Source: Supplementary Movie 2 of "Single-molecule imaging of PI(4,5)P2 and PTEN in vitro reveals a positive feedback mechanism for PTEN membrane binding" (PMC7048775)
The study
The authors build a cell-free assay to film single molecules of PTEN, a lipid phosphatase whose product is the lipid PI(4,5)P2, on artificial membranes of controlled lipid composition. They ask how membrane lipids affect PTEN's binding and movement, and compare with living Dictyostelium cells.

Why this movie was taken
It is part of the basic description of the assay with wild-type protein. There are no cells in the frames. Flat bilayers of DOPC plus PI(4,5)P2 lie on coated glass and are filmed by TIRF microscopy, which excites fluorescence only close to the glass. PTEN purified from Dictyostelium carries a HaloTag labelled with the red dye TMR (shown in white); the lipids are not labelled. Three panels: left, 10 mol% PI(4,5)P2 in buffer without PTEN; centre, 1 mol% PI(4,5)P2 with PTEN; right, 10 mol% PI(4,5)P2 with PTEN. Frames are 16.5 ms apart for about 5 s, at about 21 °C. Scale bar 10 µm.

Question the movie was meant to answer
Can individual labelled PTEN molecules be seen on the bilayers, and how do their number and behaviour compare between the three conditions?

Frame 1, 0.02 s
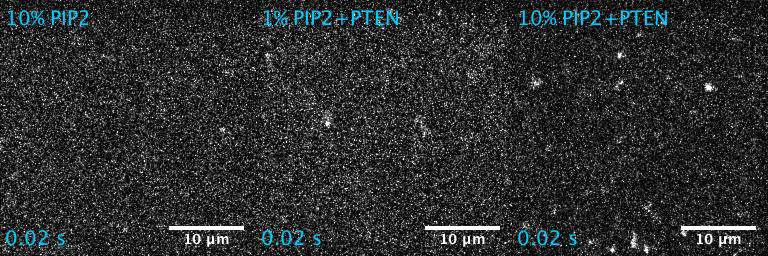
PTEN removes the 3-phosphate from PI(3,4,5)P3, producing PI(4,5)P2 and so opposing PI3-kinase. It works at the membrane surface but exchanges with a cytosolic pool, so its output depends on how often it lands, how long it stays and how far it diffuses. From other work, its basic N-terminal motif binds PI(4,5)P2 and its C2 domain contacts the bilayer, so the product may help recruit its own enzyme. Here the bilayer holds only DOPC and PI(4,5)P2, with no added substrate, so the assay isolates binding and movement from catalysis and from other cellular proteins. Dissolved PTEN-TMR should move too fast to form a spot in one frame, whereas a membrane-bound molecule lingers long enough to be seen.

PTEN is already on the 10% PI(4,5)P2 bilayer, as several discrete spots, some grouped near the lower edge. The 1% bilayer has one clear spot and perhaps one or two faint ones, and the PTEN-free bilayer has no convincing spot, so the signal probably comes from the labelled protein. Some spots are compact and others ragged, perhaps from movement during the exposure. The brightest could be more than one molecule. One frame cannot reveal dwell time or diffusion.

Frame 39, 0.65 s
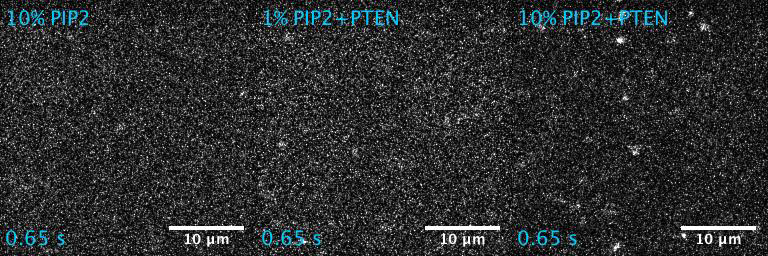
PTEN on the 10% PI(4,5)P2 bilayer is mostly turning over within tenths of a second, with the bound population renewed from solution, while a few molecules stay. Most spots of the earlier lower-edge group have gone, while new ones appear briefly, including a very bright one near 0.33 s and an elongated one near 0.55 s. Each loss could mean dissociation, TMR bleaching or diffusion away. The elongated spot suggests movement during one exposure, though two neighbouring molecules could look similar.

One compact spot near the upper edge apparently persists throughout, shifting about 2 µm, so it seems to slide on the fluid bilayer rather than stick to the glass. A slow spot near the lower edge, and apparently a second beside it, also last from about 0.1 s to the end of this stretch while moving no more than about 2 µm. Bound PTEN therefore probably differs in dwell time and mobility, perhaps through different numbers of lipid contacts.

At 1%, PTEN spots are scarcer, about three or four per exposure against nine at 10%, and none clearly persists, as expected with fewer PI(4,5)P2 sites. The PTEN-free bilayer shows only occasional faint specks, supporting the earlier assignment of the signal to PTEN-TMR.

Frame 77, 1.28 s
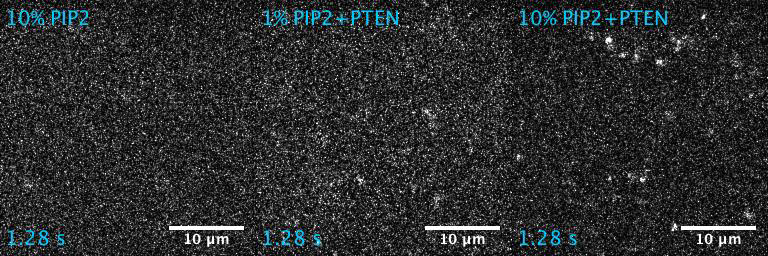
PTEN on the 10% PI(4,5)P2 bilayer becomes more numerous, rising from about 9 visible spots per exposure before 0.65 s to about 14 now, and a crowd of bright spots gathers near one upper corner from about 0.95 s. Fresh landings or lateral arrival from outside the view could both supply it. The population shows at least two kinds of behaviour. The long-lived compact spot near the upper edge shifts roughly 1.5 µm by 0.97 s, then stays within about half a micrometre to 1.28 s. A neighbour seen from 1.07 s is similarly slow, and another spot near the lower edge apparently persists throughout. Elsewhere, ragged or stretched spots come and go, fitting brief binding or rapid diffusion. The slow molecules may contact more PI(4,5)P2, but bilayer defects or transient contact with the coated glass could also restrain them, so the earlier preference for free sliding should be softened.

At 1%, PTEN still lands: a broad, blurred spot appears at 0.97 s and several at 1.18 s, but none can be followed securely. Lower PI(4,5)P2 thus seems to leave fewer long-lived PTEN molecules rather than abolish binding. On the PTEN-free bilayer a bright spot moves for about 0.08 s from 0.75 s, and another lingers at the side edge from about 0.88 to 1.02 s, so impurities there can also persist and move.

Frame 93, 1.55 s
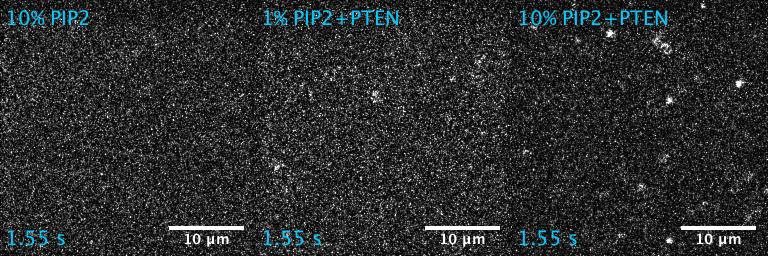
A PTEN molecule on the 10% PI(4,5)P2 bilayer now seems to stay bound while travelling far. One spot below the upper edge can be linked through each sampled moment, ending about 5 µm away in 0.27 s, although neighbours make the linking less than certain. The old upper-edge molecule moves only about 1 µm over the same interval. Such contrast fits PTEN held by mobile lipids in a fluid bilayer, with some molecules slowed by extra lipid contacts or the support. The fast, long-bound molecule blurs my earlier split between slow, persistent and fast, brief binders: dwell time and mobility can vary separately.

A bright spot appears by 1.50 s and remains about 1 µm away at 1.55 s, probably a fresh landing from solution.

At 1%, PTEN stays sparse, but two spots can be linked through consecutive exposures for about 0.1 s each, one from 1.40 to 1.48 s and one near an upper corner from 1.43 to 1.53 s. Binding there need not end within one exposure. Without PTEN, a fainter spot apparently lingers within about 2 µm from 1.35 s, so lasting alone does not mark a spot as PTEN.

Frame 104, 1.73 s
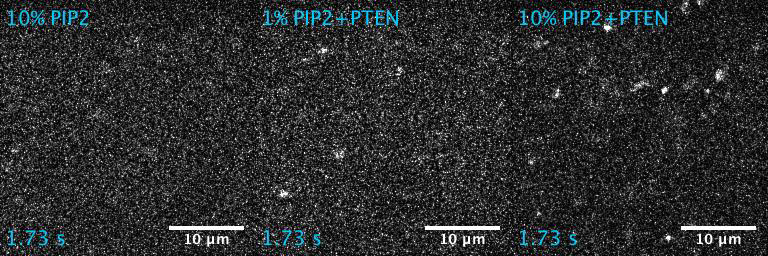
PTEN on the 10% PI(4,5)P2 bilayer now shows wandering more clearly: a bound molecule below the upper edge can be linked throughout, taking steps of about 1–2 µm and doubling back to finish only about 1.5 µm from its start. That path suggests Brownian diffusion with mobile lipids rather than directed transport, although neighbours could have swapped identities. A second molecule to its side also stays bound, alternating between compact and ragged. Raggedness thus probably reflects movement during the exposure and need not mean brief binding, as I implied at 1.28 s. The upper- and lower-edge molecules still move little, consistent with restraint by defects, the support or extra lipid contacts. Another molecule, bright at 1.58 s, is gone by 1.62 s, so short visits continue.

At 1%, few PTEN spots show at 1.62 s, but several do by 1.73 s, and an upper one is plausibly linked from 1.65 s. Sparse PI(4,5)P2 therefore probably still permits mobile binding across several exposures. Without PTEN, a faint spot near the side edge can be linked in most exposures from 1.58 s, wandering about 4–5 µm, probably an impurity, so single tracks on the PTEN bilayers need the same caution.

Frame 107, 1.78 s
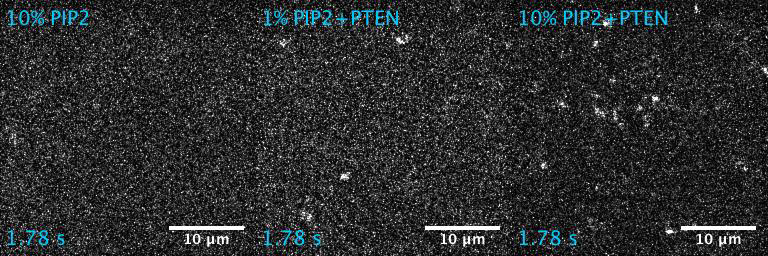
PTEN on the 1% PI(4,5)P2 bilayer is staying bound while diffusing fast. Four molecules at 1.73 s can plausibly be linked across consecutive exposures to 1.78 s, mostly in steps of about 1–3 µm. Their directions differ, so drift is not the cause. This weakens my 1.28 s inference that sparse lipid leaves fewer long-lived molecules: large jumps between samples could have hidden persistence. Steps this long suggest faster diffusion than is usual on supported bilayers, perhaps because few lipid contacts or weak coupling to the glass leave little drag.

The 10% bilayer still holds more PTEN, with mixed mobility. The upper- and lower-edge molecules stay within about 1 µm and a central one creeps less than 2 µm, while ragged neighbours shift or fade. More PI(4,5)P2 contacts may slow some molecules, although local restraint remains possible.

Without PTEN, one faint side-edge speck recurs, probably a contaminant, so persistence alone does not identify PTEN.

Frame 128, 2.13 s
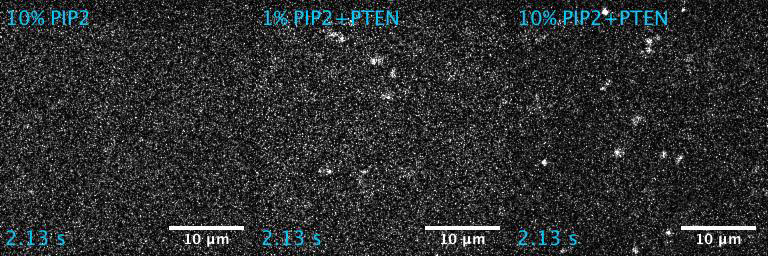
PTEN on the 10% PI(4,5)P2 bilayer still mixes restrained and roaming molecules. The upper- and lower-edge molecules have now apparently lasted about 2 s. The lower one stays within a few micrometres, whereas the upper one has crept about 6 µm outward since the start, roughly 1.5 µm of it since 1.78 s, so it is slowed rather than held at one site. A third near the side edge stays within roughly 2 µm. If each is one TMR-labelled protein, the dye can outlast most visits, so the quick losses elsewhere are more likely unbinding or diffusion than bleaching. A restraining site that is refilled could mimic the lower molecule but hardly the creeping one; a small aggregate could look like either.

A central molecule can be linked from 1.85 to 2.13 s, moving about 5 µm while alternating between compact and ragged, probably because its movement within each exposure varies. The cluster around it at 1.78 s dispersed by 1.85 s, so it was probably a chance encounter.

At 1%, PTEN falls to a few faint spots at 1.95 s, then reaches about six by 2.13 s, as expected of random exchange in a small population; few links survive the whole interval. Without PTEN, the faint side-edge spot can still be linked within a few micrometres until about 2.08 s, so that impurity lasts about half a second.

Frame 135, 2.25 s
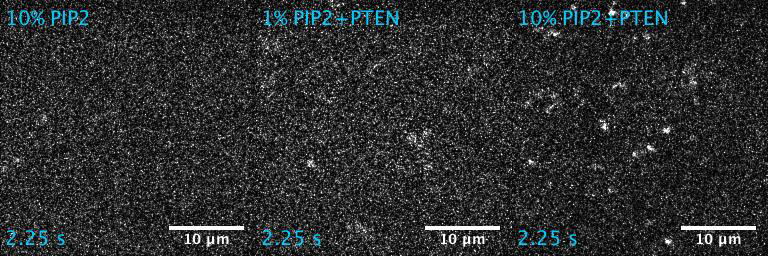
PTEN on the 10% PI(4,5)P2 bilayer shows how one bound molecule can change appearance as it moves. A central molecule can be linked from 2.13 to 2.25 s in steps of up to about 1.5 µm, doubling back and finishing ragged. Just below it, a molecule seen from 2.22 s smears over about 2 µm in one exposure, then becomes compact again at 2.25 s, although two neighbours could mimic this. The upper- and lower-edge molecules remain restrained, while the side-edge one creeps nearly 2 µm, so it is slowed rather than fixed.

At 1%, visible PTEN falls from about six spots to barely any at 2.18 s, then several at 2.22 s. Exchange probably contributes, but fast molecules may also spread their light into the background. Counts at 1% are therefore probably lower limits, which my exchange-only reading at 2.13 s overlooked. One PTEN there can be linked from 2.22 s in steps of about 1–1.5 µm, ending about 2 µm away as a broad patch.

Without PTEN, only faint specks appear.

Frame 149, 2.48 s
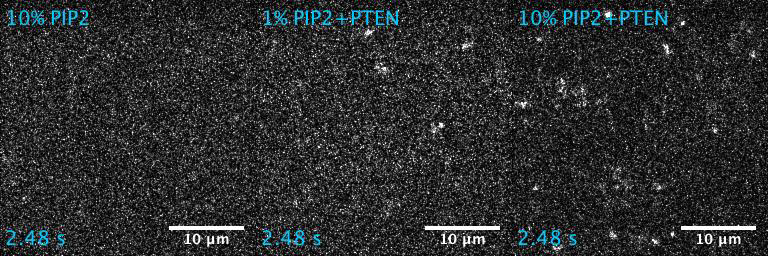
PTEN on the 10% PI(4,5)P2 bilayer redistributes as molecules diffuse and exchange. The group of bright molecules in the middle at 2.25 s has scattered, leaving that area nearly bare by 2.45–2.48 s while several spots lie nearer the lower edge. Chance exchange in a small population could do this without any lipid patch attracting PTEN. One molecule can plausibly be linked from 2.28 to 2.48 s, alternating steps of about 1–2.5 µm with a pause near 2.37–2.40 s, then heading back. A brief pause suggests that slowing can be temporary, perhaps through extra lipid contacts, though random diffusion also gives short steps.

The upper- and lower-edge molecules persist, but the side-edge one can no longer be followed securely.

At 1%, one bright PTEN at 2.33 s moves under 1 µm by 2.37 s, dimming, and may continue to 2.40 s. Of four distinct spots at 2.48 s, one probably matches a bright molecule about 2 µm away one exposure earlier; the others are fresh landings or fast movers coming into focus as they slow. Their brightness resembles many 10% spots, so both conditions probably show the same labelled protein, but brightness says nothing about dwell time or mobility. Without PTEN, two faint spots can each be linked for about 0.1 s, so short links at this brightness do not identify PTEN.

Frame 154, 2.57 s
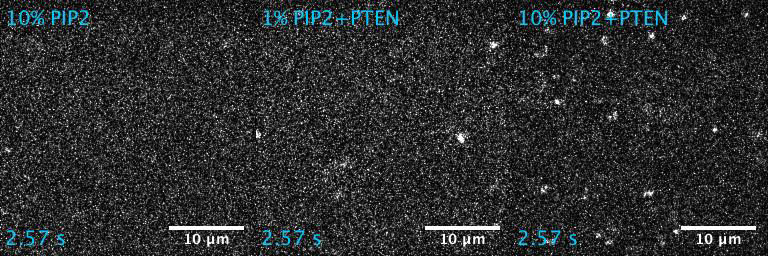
PTEN on the 1% PI(4,5)P2 bilayer now appears to stay bound through consecutive exposures. An upper molecule seen at 2.53 s moves about 1 µm and then half a micrometre by 2.57 s. A lower one moves about 2 µm and then 1.5 µm, brightening as it goes, and may be the ragged molecule already nearby at 2.48 s, although that link needs a jump of about 4 µm. Slower motion could concentrate its light, but so broad and bright a spot could also be two molecules. Fairly slow movement is therefore possible on sparse PI(4,5)P2, but two hand-picked molecules cannot show how common it is, so the idea that extra lipid contacts slow PTEN still stands.

At 10%, two PTEN molecules remain linked throughout in steps of roughly 0.3–1.7 µm, ending about 1.5–2.5 µm from their starts; the lower turns ragged and then compact again. A small spot near the side edge stays put in every exposure, so it is probably pinned by a defect or the glass, unlike the slowly moving edge molecules. Without PTEN, only faint specks appear.

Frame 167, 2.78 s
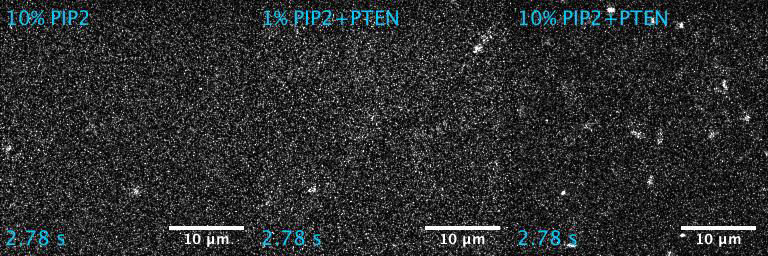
PTEN on the 1% PI(4,5)P2 bilayer can apparently stay bound for at least 0.2 s while diffusing. The upper molecule can be linked throughout in reversing steps of roughly 1–3 µm, looking compact, faint or streaked by turns and ending as a smear about 3 µm long, although neighbours could have substituted. The bright lower molecule disappears between 2.57 and 2.60 s through unbinding, bleaching or a fast departure.

At 10%, PTEN remains more numerous. The upper-edge molecule persists, and a lower one roams within about 3 µm from 2.63 s. The apparently pinned spot is last clear at 2.63 s; a moving molecule nearby by 2.68 s could be that one released, so its restraint was not permanent.

The PTEN-free bilayer now carries a clear spot from 2.68 to 2.78 s, wandering about 1 µm, and a fainter one at the side edge stays within about 1–1.5 µm from 2.57 to 2.78 s. Both are probably fluorescent contaminants: some slow spots attributed to PTEN could be impurities, although the larger number at 10% still supports PTEN binding.

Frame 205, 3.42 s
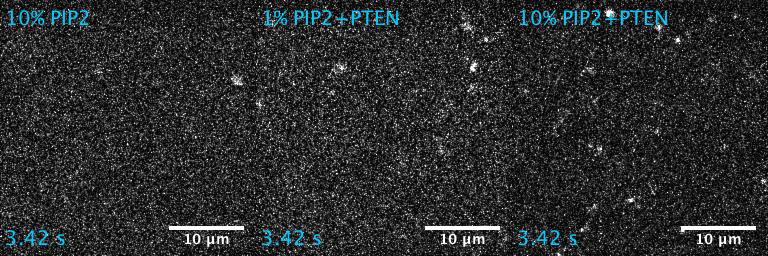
PTEN on the 10% PI(4,5)P2 bilayer keeps a few restrained molecules while the rest of the bound population is renewed. The upper-edge molecule stays within about 1 µm, extending its apparent lifetime to about 3.4 s, and a neighbour can be linked throughout within about 3 µm. By contrast, a bright group in the middle at 3.20 s is gone by 3.32 s, when three compact spots lie near the lower edge; diffusion, unbinding and fresh landings could all contribute.

At 1%, spots recur near one upper corner, either a lingering molecule or repeated visits, and about four clear ones are visible at 3.42 s.

The PTEN-free bilayer shows two clear spots at 3.00 s. One can plausibly be linked to 3.42 s, shifting roughly 2–4 µm between views yet ending within about 2 µm of its start, so a bilayer-associated fluorescent impurity is probable. Persistence with mobility therefore does not identify PTEN. The consistently higher number at 10%, about 12 spots per exposure here against about 4 at 1% and 2 without PTEN, remains firmer evidence.

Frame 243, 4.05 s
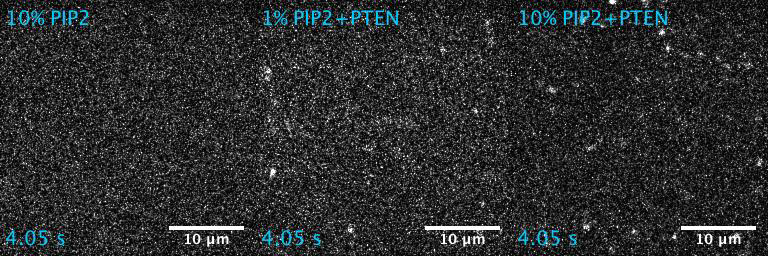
PTEN on the 10% PI(4,5)P2 bilayer keeps exchanging around a few long-stay molecules. The upper-edge molecule, now apparently bound for about 4 s, creeps roughly 1.5 µm outward after 3.63 s to the border of the view, so it is slowed rather than fixed. Its neighbour can again be linked throughout, staying within about 3 µm. A row of spots in the middle at 3.83 s is gone by 3.95 s, through unbinding or fast diffusion.

At 1%, a gathering of about five spots in one upper corner at 3.52 s has cleared by 3.63 s, favouring a chance cluster over a retaining site. Elsewhere a spot can be linked from 3.73 to 4.05 s in reversing steps of about 2 µm, consistent with PTEN diffusing while bound, although an impurity remains possible.

Without PTEN, the wandering spot turns ragged at 3.83 s and is missing from 3.95 s, after bleaching, detaching or leaving the view. That bilayer then looks empty while both PTEN bilayers still carry spots, strengthening the case that most of their signal is PTEN-TMR.

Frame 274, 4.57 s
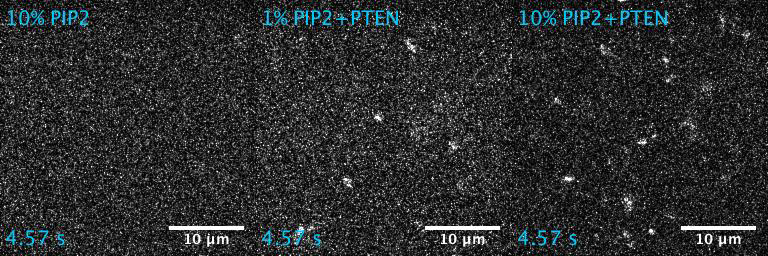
PTEN on the 10% PI(4,5)P2 bilayer still combines long retention with renewal. The upper-edge molecule creeps about 1 µm and remains partly visible at the border, extending its apparent stay to about 4.6 s, and its neighbour lingers within about 4 µm. A bright molecule near the lower edge can be followed through the whole interval in steps below about 1 µm, staying within about 3.5 µm, while others around it come and go.

At 1%, PTEN has become more numerous, averaging about six spots per exposure where the first second or so gave about three; the PTEN-free bilayer shows no such rise, so more PTEN is probably landing or being held, although one small view cannot exclude chance. The bright side-edge molecule moves about 3 µm by 4.13 s and is gone by 4.22 s. Another, broad at 4.32 s, jumps about 3 µm, then shifts only about 1 µm between views, perhaps meeting local restraint. At 4.57 s the 10% bilayer still carries about three times as many spots, as expected if PI(4,5)P2 supports retention.

The PTEN-free bilayer's emptiness at 4.05 s was temporary: a spot, probably another impurity, can be linked from 4.13 to 4.37 s, mostly in steps of about 1–2.5 µm, so mobility does not identify PTEN either.

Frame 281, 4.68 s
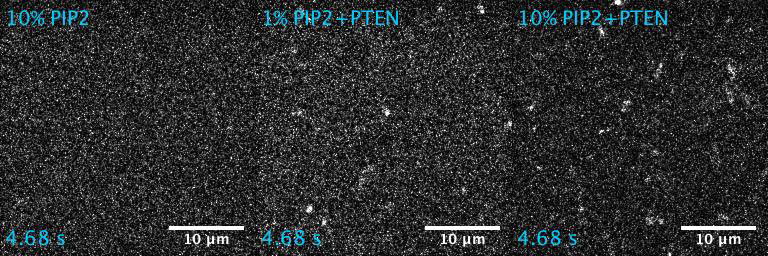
PTEN on the 1% PI(4,5)P2 bilayer can apparently stay bound for at least 0.1 s. A central molecule links through consecutive views from 4.57 to 4.68 s in reversing steps of roughly 0.3–1.7 µm, ending about 1.3 µm from its start. An upper molecule stays within about 1 µm until 4.65 s, smears over some 4 µm at 4.67 s and is then lost, as if slow binding gave way to fast diffusion or release; two fast neighbours could mimic this. Another, ragged at 4.65 s, becomes a faint patch by 4.68 s, supporting the earlier point that fast molecules are undercounted.

At 10%, the upper-edge molecule, again bright at the border, and its neighbour still linger, the neighbour within about 3 µm. A bright lower molecule is lost by 4.60 s, so turnover continues around them.

The PTEN-free bilayer shows no convincing spot, which favours PTEN as the source here, though the earlier impurities keep single tracks uncertain.

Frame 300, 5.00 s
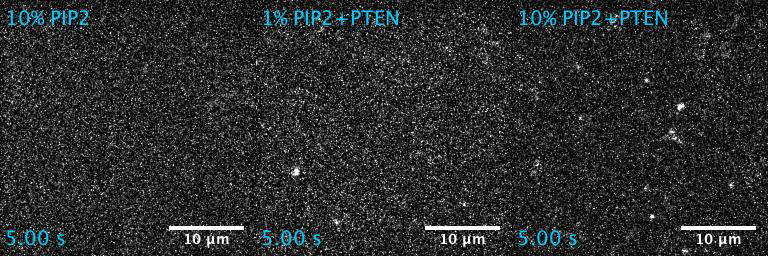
PTEN on the 1% PI(4,5)P2 bilayer can apparently remain bound for about 0.3 s. The bright lower molecule at 4.68 s is found in every exposure through 5.00 s, moving mostly 0.5–1 µm and never more than about 2 µm at a time, and ends about 5 µm away. The central molecule stays within about 2 µm until 4.77 s and is gone by 4.78 s, through unbinding, bleaching or a fast departure. So even sparse lipid probably allows long, mobile and sometimes fairly slow visits.

At 10%, one small spot stays within about 1–1.5 µm from 4.78 s; it can be linked back to the upper-edge molecule's old neighbour, so that molecule is apparently still bound. A nearby molecule wanders some 3 µm, sharpening from ragged to compact. A third holds within about 1.5–2 µm, then is missing at 5.00 s, through unbinding, bleaching or fast departure. The upper-edge molecule is last seen at the border at about 4.97 s, so it may simply have left the view. Bound PTEN remains about two to three times more numerous than at 1%.

Without PTEN, one bright spot appears for about 0.05 s around 4.93 s, probably an impurity; otherwise that bilayer is empty, which supports PTEN-TMR as the main source.

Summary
PTEN cycles between solution and membrane, and becomes visible as a spot when PI(4,5)P2 in the bilayer holds it long enough. On the 10% bilayer, several molecules are bound at 0.02 s and the population then keeps renewing: a central group at 2.25 s has scattered by 2.48 s, and a row of spots at 3.83 s is gone by 3.95 s. Among these visitors, many molecules wander in reversing steps of about 1–3 µm, as expected of diffusion with mobile lipids. A few are restrained: one near the upper edge apparently stays almost 5 s while creeping about 7 µm outward, and its neighbour apparently lasts over 4 s while creeping the opposite way, so drift is not the cause. On the 1% bilayer, PTEN is sparser and fluctuates from barely any spots (2.18 s) to about six (2.13 s), yet some molecules can plausibly be linked for 0.1–0.3 s. Visible PTEN is not quite steady: at 10% it rises from about 9 spots per exposure before 0.65 s to about 14 by 1.28 s and then fluctuates, and at 1% it grows from about 3 early to about 6 after 3.4 s. The PTEN-free bilayer shows no such rise, only specks and a few lasting, probably contaminant, spots.

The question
Mostly answered for number, partly for behaviour. Spots consistent with individual PTEN-TMR molecules are visible on both PTEN bilayers. Averaged over the movie, about 13 are seen per exposure at 10%, 4–5 at 1% and 1–2 without protein. The control is not clean: impurities there can last and wander (1.58–2.08 and 3.42 s), so single tracks are not proof of PTEN. Bound molecules at both lipid levels appear, move and vanish. Between consecutive exposures, PTEN at 1% typically moves about 1.5 µm against about 0.8–1 µm at 10%, and links fade sooner at 1%, so binding there looks more mobile and perhaps shorter; the longest stays are at 10%. Dwell time itself remains unresolved, because fast molecules are undercounted and lost, some 1% spots may be impurities, and each condition is one view. Single-molecule identity was not tested by bleaching steps.

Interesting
1. PTEN at 10% ranges from roaming to nearly stationary. Slow molecules may contact more lipids, or meet defects, glass or aggregates. The higher mobility at 1% favours a role for lipid contacts, particularly since labelled PI(4,5)P2 itself moves alike, about 0.7 µm per exposure, in the study's separate 1% and 10% bilayers. The range is fairly sure, its cause unknown. Test: track many molecules, count bleaching steps, use a cushioned bilayer and mutate the PI(4,5)P2-binding motif.

2. Ten times more PI(4,5)P2 gives only about three times more visible PTEN, or about four times after subtracting the control. Binding could be approaching saturation, DOPC alone could retain some PTEN, or fast molecules at 1% could be missed. Confidence is low to moderate, since another 10% view in this study holds about three times more wild-type spots. Test: titrate PI(4,5)P2 from 0%, with shorter exposures and matched protein concentration.

3. Apparently the same molecule alternates between compact and ragged, as from 1.85 to 2.13 s at 10%, and one at 1% smears suddenly at 4.67 s. PTEN may switch between slow and fast bound states, perhaps by changing lipid contacts; random steps or swapped neighbours could look alike. Confidence is low to moderate. Test: stroboscopic imaging at lower density, with diffusion-state analysis against simulated single-state motion.

